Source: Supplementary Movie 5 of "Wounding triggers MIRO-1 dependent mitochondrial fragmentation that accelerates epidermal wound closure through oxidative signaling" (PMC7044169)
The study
The authors wound the epidermis (skin) of living adult C. elegans with a laser or a needle, film the mitochondria and the wound, and test which genes and signals matter for the mitochondrial response and for wound closure.

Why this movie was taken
It compares two genotypes after laser wounding. Top panel, labelled mito::dendra2: wild type. Bottom panel, labelled mito::dendra2;drp-1: the drp-1(tm1108) mutant, which lacks function of DRP-1, a GTPase known for its role in mitochondrial fission. In both, a mitochondrial matrix-targeted fluorescent protein (dendra2, expressed in the adult epidermis from the col-19 promoter) marks epidermal mitochondria, shown in white on black. Imaging was by spinning disk confocal microscopy. The printed clock runs from 00:00 to 02:08, read as minutes:seconds; 65 frames, so about 2 s apart. Scale bar 10 µm. The type of laser and the exact moment of the wound are not stated for this movie.

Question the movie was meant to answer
What do epidermal mitochondria look like before and after a laser wound, over what area and how soon does anything change, and does the drp-1 mutant differ from wild type?

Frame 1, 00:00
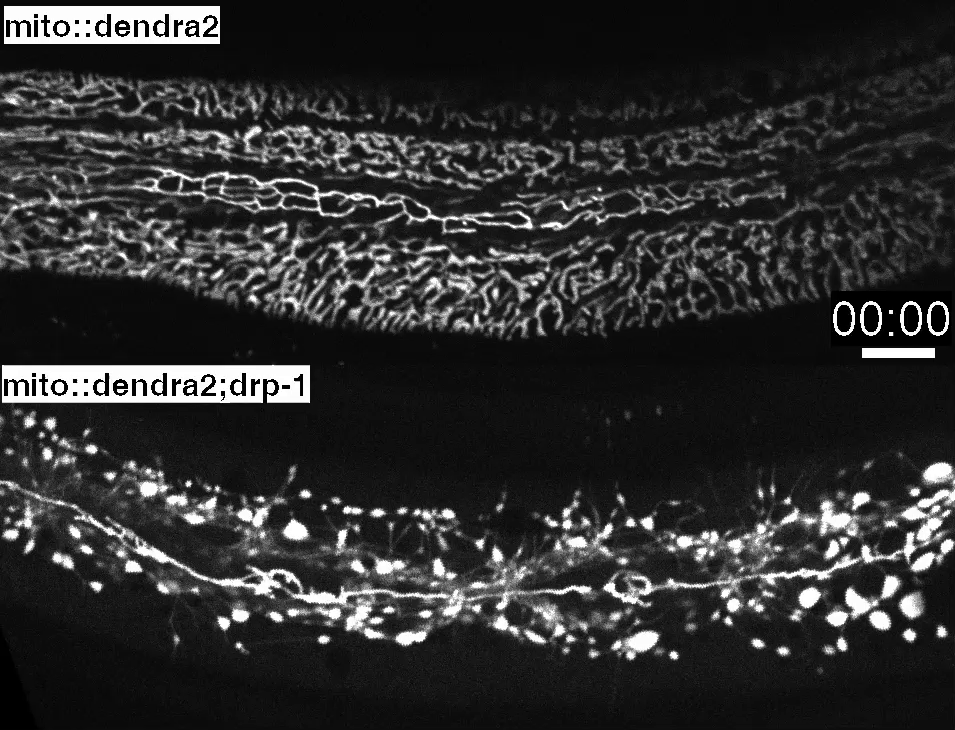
The adult *C. elegans* epidermis is mostly one giant syncytium, hyp7, a thin shared cytoplasm under the cuticle, with a narrow seam syncytium along each flank. With no internal membranes to confine damage, a laser hole in hyp7 can let calcium and other signals spread far from the wound. Mitochondria buffer calcium and make ATP and reactive oxygen species, and their shape reflects a balance of fusion and DRP-1-driven fission. The wound therefore tests how fast and how far this network responds, and whether the response needs DRP-1.

Neither animal shows an obvious wound or local loss of mitochondria yet, so I take this as the baseline. Wild-type epidermis holds a dense network of slender, branched matrix tubules, short and often crosswise near the body edges. The brighter lengthwise mesh at mid-flank is probably the seam.

The drp-1 mutant is already abnormal: its matrix has gathered into swollen bodies, some joined by faint threads, beside one very long, looped tubule, probably in the seam. In worm muscle, DRP-1 loss similarly leaves matrix clumps linked by thin membrane tubes that fail to sever. Round bodies here therefore need not mean fragmentation, and any wound response must be judged against each genotype's own starting state.

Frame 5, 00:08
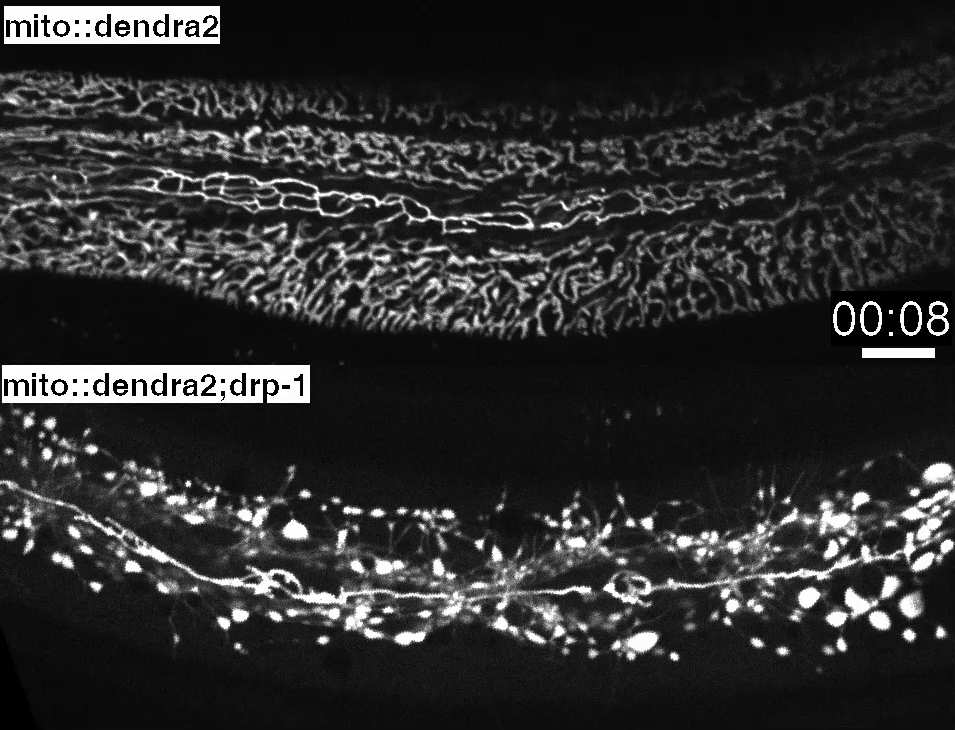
Over these eight seconds both epidermises stay at rest. The wild-type tubules keep the same branches and junctions, including the bright seam mesh, and the *drp-1* bodies, their connecting threads and the long looped tubule hold their shape and place. No gap or local loss of matrix signal marks a wound in either animal, so the laser has probably not yet hit, although a wound outside the field cannot be excluded.

This sets the resting pace of the system: fission, fusion and transport in the uninjured adult epidermis are too slow or too sparse to remodel the network visibly in eight seconds. The mutant's swollen bodies are likewise stable over this time, a standing defect and not a collapse in progress. Repeated imaging alone has not fragmented either network, so a widespread change within a few seconds would stand out from this baseline.

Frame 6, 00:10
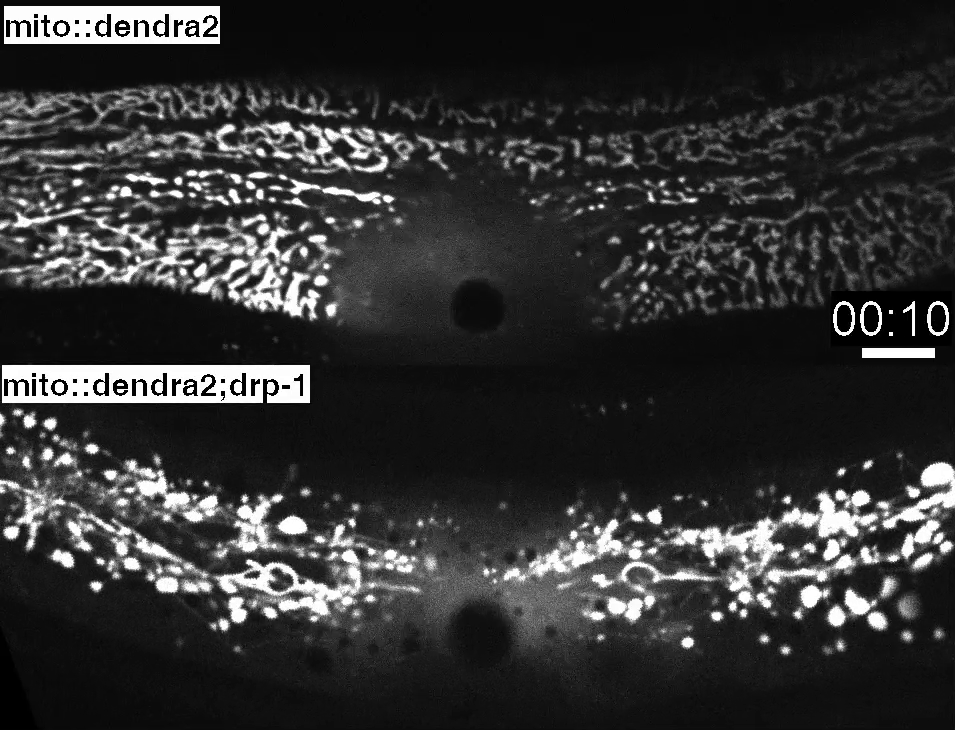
The laser has now breached both epidermises, and the wild-type network transforms within one 2-second interval. Each wound site shows a round dark disc, roughly 7-9 µm wide, either a hole or a laser-made gas bubble, beside a zone largely emptied of mitochondria. The haze there is probably dendra2 spilled from ruptured matrix: in the mutant it outlines many small, dark, round organelles, as protein loose in the cytoplasm would.

Wild-type hyp7 tubules beside the gap become dots and thick rods, and the seam mesh becomes rows of beads reaching about 60 µm from the wound, while most hyp7 tubules stay branched. This spread suggests a signal or stress travelling from the wound, perhaps calcium influx or osmotic shock, with the seam responding farther than hyp7. A matrix marker cannot tell true fission from constriction of still-connected tubules.

The *drp-1* epidermis also responds at once: beside the wound its stalked bodies and threads become crowded spots and small dots. Its long tubule is cut but persists as tube and loops on either side. That could reflect a need for DRP-1 in the spreading response or simply a tubule slower to bead, since many wild-type hyp7 tubules also persist.

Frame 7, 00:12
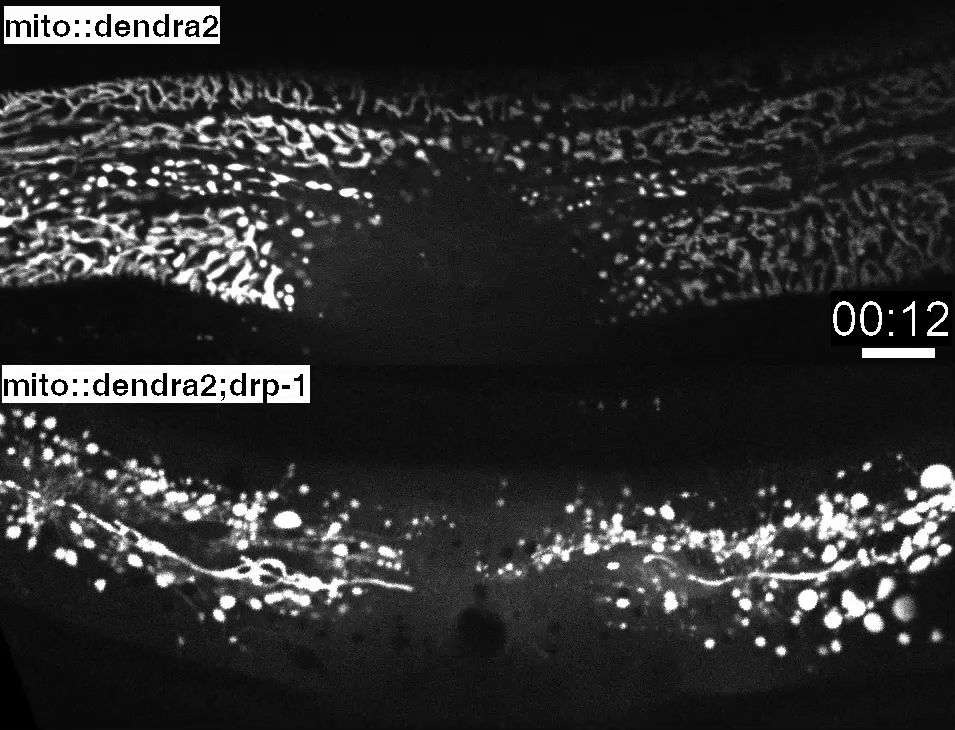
The wild-type response now consolidates close to the wound rather than sweeping outward. Hyp7 mitochondria at the margins round into separate dots and the cleared zone widens by several micrometres, mostly on one side, where the whole network shifts away. That suggests recoil of the punctured epidermis or outflow of cytoplasm, in addition to mitochondrial loss. Distant hyp7 tubules stay branched, so severity still falls with distance there.

The wild-type dark disc has vanished within 2 seconds, far too fast for actin-based repair, so it was probably mainly a laser-made gas bubble and not the hole; the mutant's disc has only shrunk. The haze dims in both animals, as expected if freed dendra2 diffuses away or leaks out.

In *drp-1*, the long tubule shifts and its loops flatten or open, and most of it stays smooth. At the far end of one arm, however, about 60 µm from the wound, a strand that was continuous at 00:10 now shows gaps between bright blobs. A slight loss of focus could add to this, but beading has probably begun there, so the mutant tubule is not simply resistant and its breakup need not start at the wound.

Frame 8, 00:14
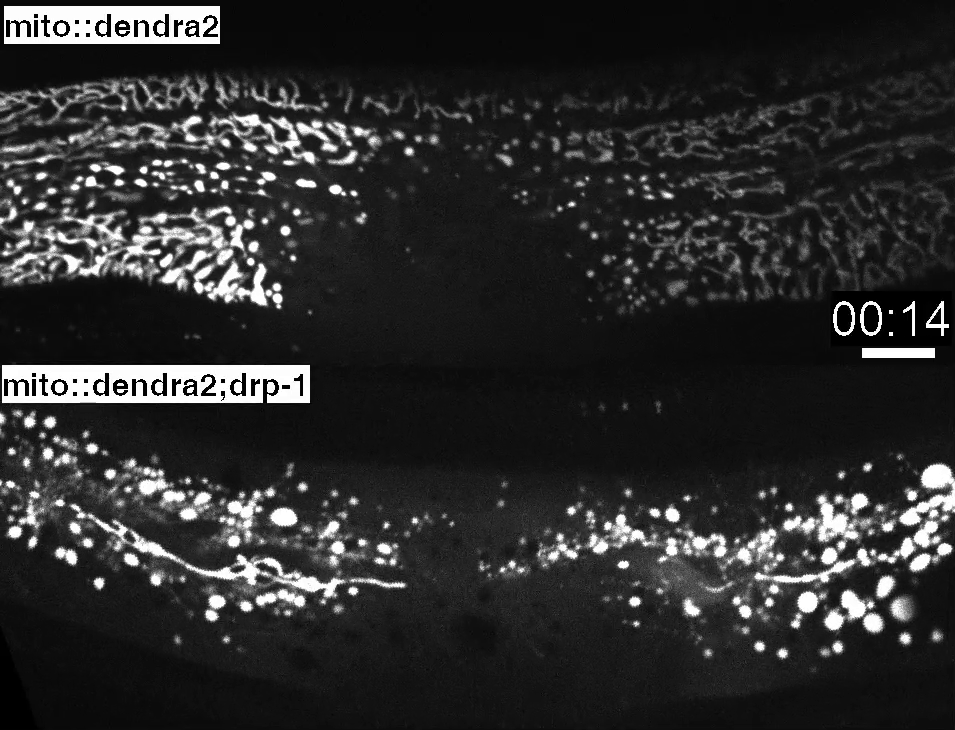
The wild-type response has slowed sharply. After the near-instant conversion at 00:10, most beads, thick rods and distant tubules keep their shapes, with only slight further rounding at the hyp7 margins. Several seam beads still have tapered ends and faint strands between them, so part of this row may be constricted tubule with continuous matrix rather than fully divided mitochondria.

Mitochondria on both sides of the wild-type gap now move the same way by roughly 1-2 µm, so one margin retreats while the other advances and the gap stays about 40 µm wide. That favours bulk tissue or body movement over further clearing, and it is not evidence of wound closure.

The *drp-1* disc has almost gone too, fitting a collapsing bubble. One stretch of the long tubule near the wound dims and shifts, perhaps by leaving focus or losing matrix. The middle of each arm stays smooth, but the far end of one arm is now a row of separate spots, so beading without DRP-1 is under way about 60 µm from the wound within 4 seconds. Among the swollen bodies many threads have gone and outlines are rounder, so the wound is also reshaping matrix that was already clumped.

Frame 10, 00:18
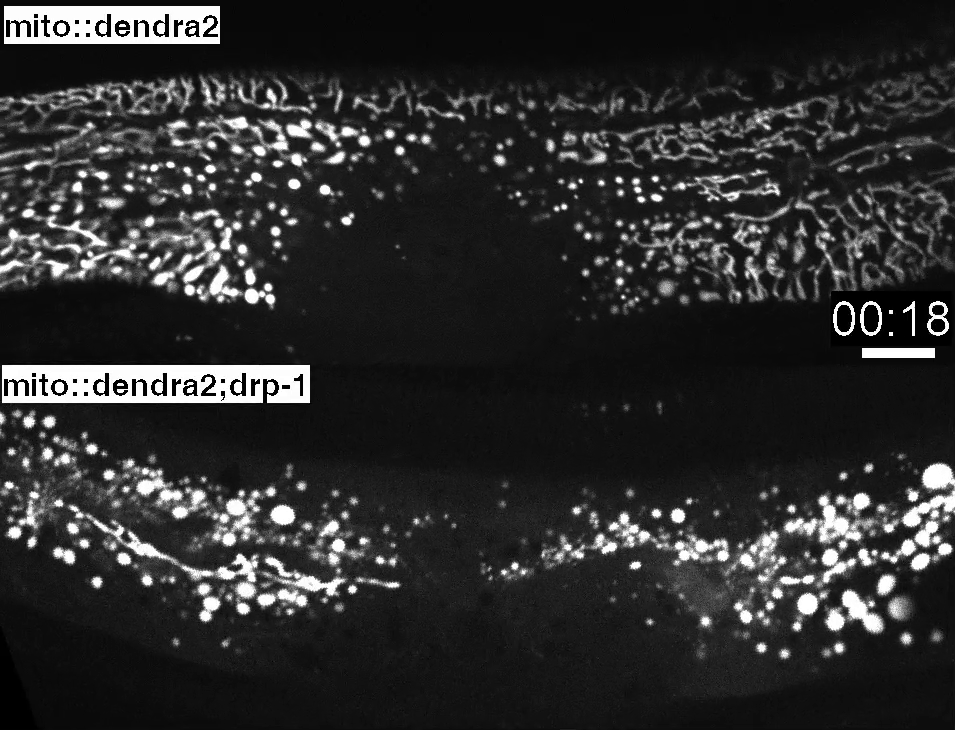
Both epidermises keep remodelling after the initial burst, and *drp-1* now changes more. One mutant arm, a smooth tube at 00:14, is pinched at 00:16 and by 00:18 is short pieces and spots lying along the same line. Neighbouring bodies stay sharp and in place, so this is probably real beading, about 6-8 seconds after the wound and without DRP-1. The other arm constricts just behind its cut end and its loops kink into segments. The swollen bodies lose most connecting threads and become rounder, as matrix draining out of thin links into the larger bodies would produce.

In wild type, rods at the hyp7 margin keep shortening into rounder bodies, and many seam beads now look rounder and more separate, with fewer tapered ends. This probably reflects constricted tubules relaxing or dividing, although a focal shift, which dims one flank while sharpening the other, could hide connecting strands. Branched tubules persist farther away, and the roughly 40 µm gap is neither refilling nor clearly widening, so the damage in hyp7 remains graded with distance.

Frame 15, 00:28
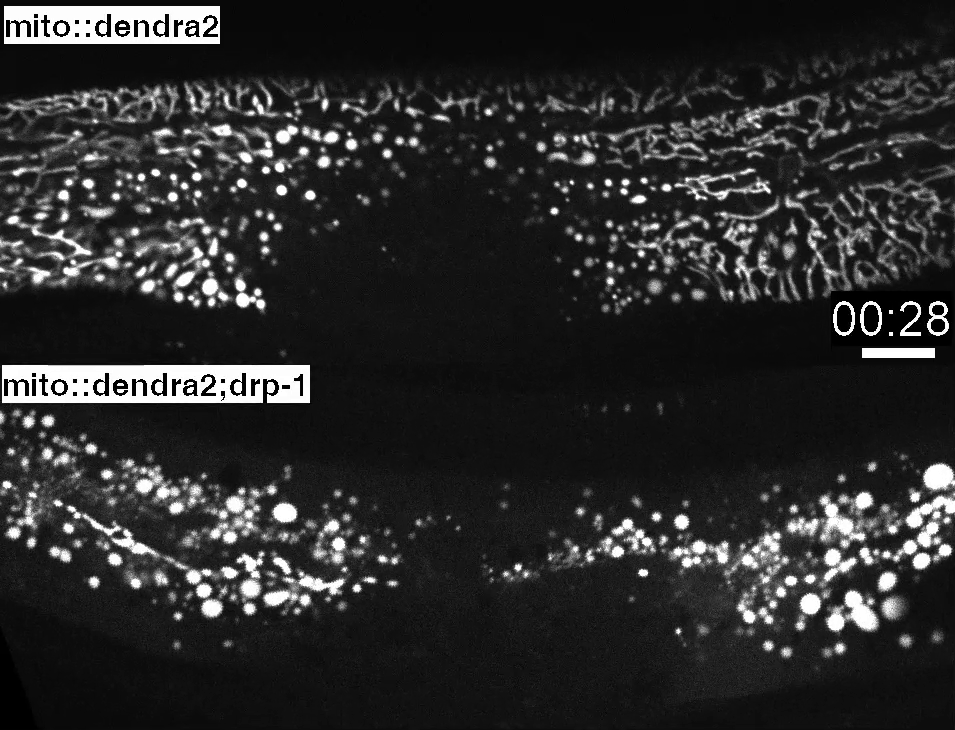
The *drp-1* mutant is changing in two opposite ways: its long tubule is breaking up while some of its swollen bodies coalesce. The cut arm was a rod up to the wound edge at 00:18; its tip then splits into short pieces and spots, and the adjoining loops become separate lumps, while the stretch farther away stays mostly continuous. In the opposite arm the pieces round into spheres. Matrix can therefore constrict without DRP-1. Osmotic swelling or calcium-driven constriction could do this, and thin membrane links may remain between the spots.

At the same time, two neighbouring bodies beside the loops meet and become one larger sphere within about 8 seconds, and a second pair joins into an oval. Either true fusion or drainage of matrix through an existing link could do this, so fewer, larger bodies are also part of the response.

Wild-type hyp7 rods beside the gap keep shortening towards ovals and spheres, probably as swelling or membrane tension rounds them, while distant branched tubules persist. Conversion here is still in progress almost 20 seconds after the wound. Both margins drift together by about 1.5 µm, so the gap is still not closing.

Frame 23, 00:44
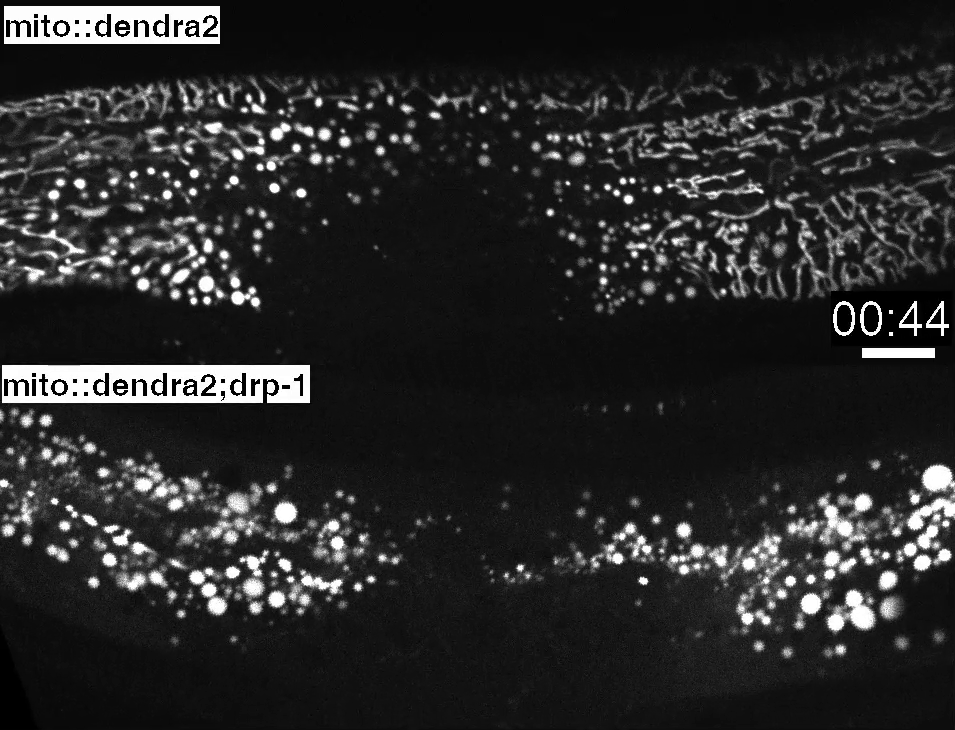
Both genotypes are still converting, each over tens of seconds. The *drp-1* tubule now beads along nearly all the remaining length of the arm that was still tubular. Loops beside the wound are already separate bodies; the middle stretch, constricted but largely joined at 00:34, becomes a row of bright spots and short rods by 00:44, 40-60 µm from the wound. The opposite arm and the far end of this one broke up much earlier, so there is no simple order outward from the wound. Local tubule thickness or tension may set the delay. Swelling or membrane tension can pearl mitochondria, and calcium entry can do so within seconds without the usual fission machinery (PMC13627768); thin links could still join these beads.

Wild-type hyp7 changes substantially. Beside one gap margin, round bodies rise from about a fifth to over half of the mitochondrial area as thick rods become ovals and spheres, and crosswise tubules at the far body edge split into dots. Wild-type seam beaded within 2 seconds, but hyp7 tubules take as long as the mutant's tubule, so this slow timing cannot by itself be blamed on losing DRP-1. Both margins drift together by about 1 µm, with no refilling or closure.

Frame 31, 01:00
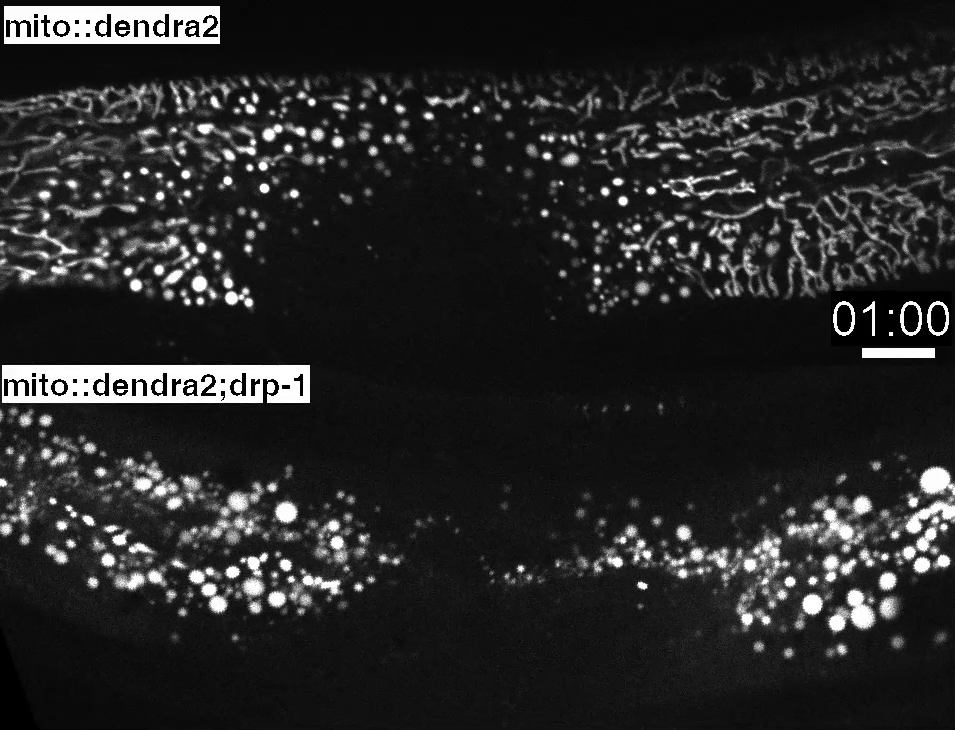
Wild-type conversion has slowed but is still creeping outward. Beside the gap, hyp7 spheres and seam beads keep their places, and a few thick ovals stay oval. About 15-25 µm beyond one margin, however, irregular short tubules separate into ovals, and round bodies grow from about 2% to 12% of the mitochondrial area there. The network beyond about 30 µm stays branched, which argues against focus or fading as the cause. The stimulus may persist weakly, or tubules already strained at 00:10 may be completing a slow division.

A bright branched piece, probably of seam, stays tubular right beside the beads. The beads do not visibly rejoin, as expected if fusion is slow or still suppressed.

In *drp-1*, the late-beading stretch of the long tubule stays a row of spots and short rods, at most slightly more separated. Most spots keep their order and place, so thin links or the cytoskeleton may still hold them.

Wild-type margins again drift together by about 1 µm, and neither gap refills. Mitochondria are not moving into the wound on this timescale, though a mitochondrial marker cannot show whether the membrane has resealed.

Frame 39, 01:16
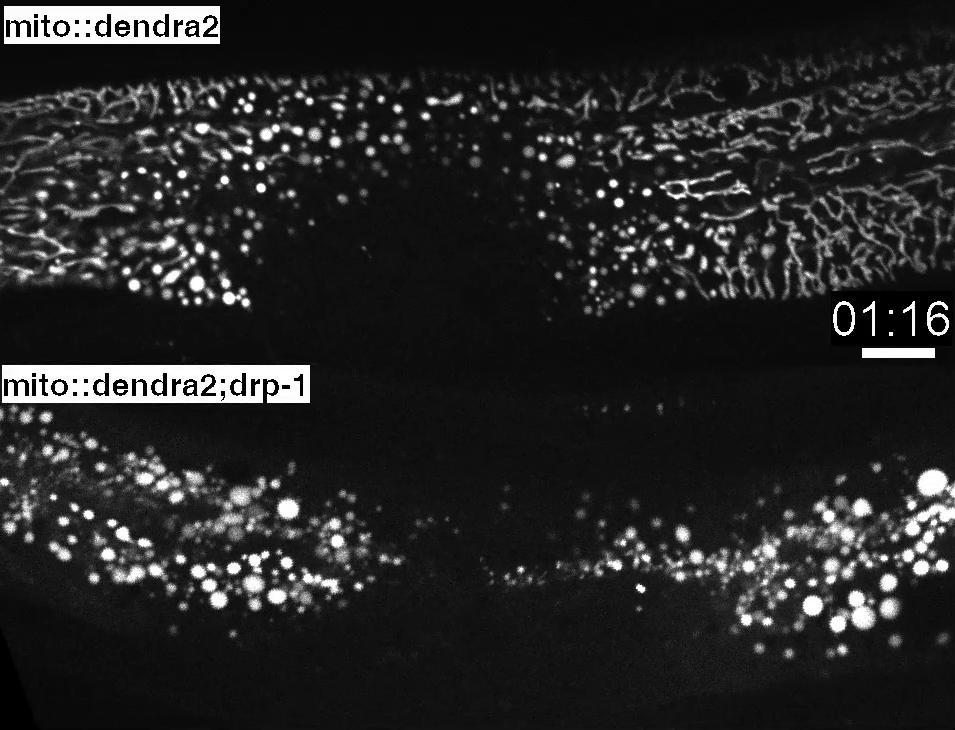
Both epidermises change only locally. In the *drp-1* mutant, the stretch of the long tubule that beaded last keeps rounding: several pointed or elongated pieces become rounder and more distinct while keeping their order in the row. Membrane tension or mild swelling could round matrix already pinched into segments, without DRP-1. The preserved order leaves open whether thin membrane links still join them.

In wild type, most hyp7 spheres, seam beads and thick ovals beside the gap persist, and distant tubules stay branched. A few tubules still convert: a curved rod within the converted zone thins and splits into pieces between about 01:08 and 01:16, passing through a necked stage. That stepwise pinching, about a minute after the wound, looks more like gradual constriction and division than rupture. Most of the boundary with the spared network has stayed put over these 16 seconds, with no visible refusion. Both margins drift together by under 1 µm, and neither gap refills.

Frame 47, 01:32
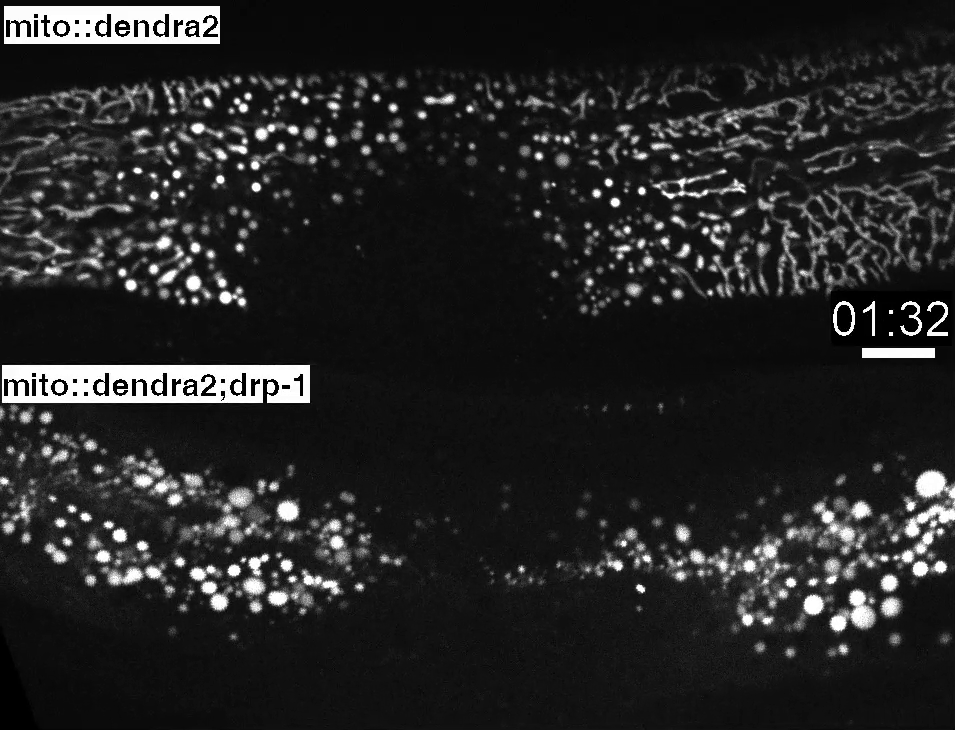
Wild-type hyp7 is still dividing tubules at the edge of its converted zone. A lengthwise tubule about 8 µm long, intact at 01:16, thins in the middle, parts at about 01:24-01:28 and lies as two tapered pieces by 01:32. Its ends thicken as the middle narrows, as if matrix were pushed aside before separation. More than a minute after the wound, this delay suggests a lingering stimulus or slow completion of constrictions started earlier; calcium was not measured here. Crosswise tubules at the far body edge near the wound are now mostly dots. The beads do not clearly rejoin, a bright branched piece of probable seam stays intact, and the network beyond it stays branched.

In *drp-1*, the last pointed or tailed pieces of the late-beaded row become compact spheres by about 01:24, then keep their order and spacing. Such relaxation, probably driven by membrane tension or mild swelling, does not need DRP-1 once matrix has been pinched into segments. The dark spaces between spheres show separated matrix, but thin membrane links could remain.

Wild-type margins drift together by under 1 µm, and neither gap refills.

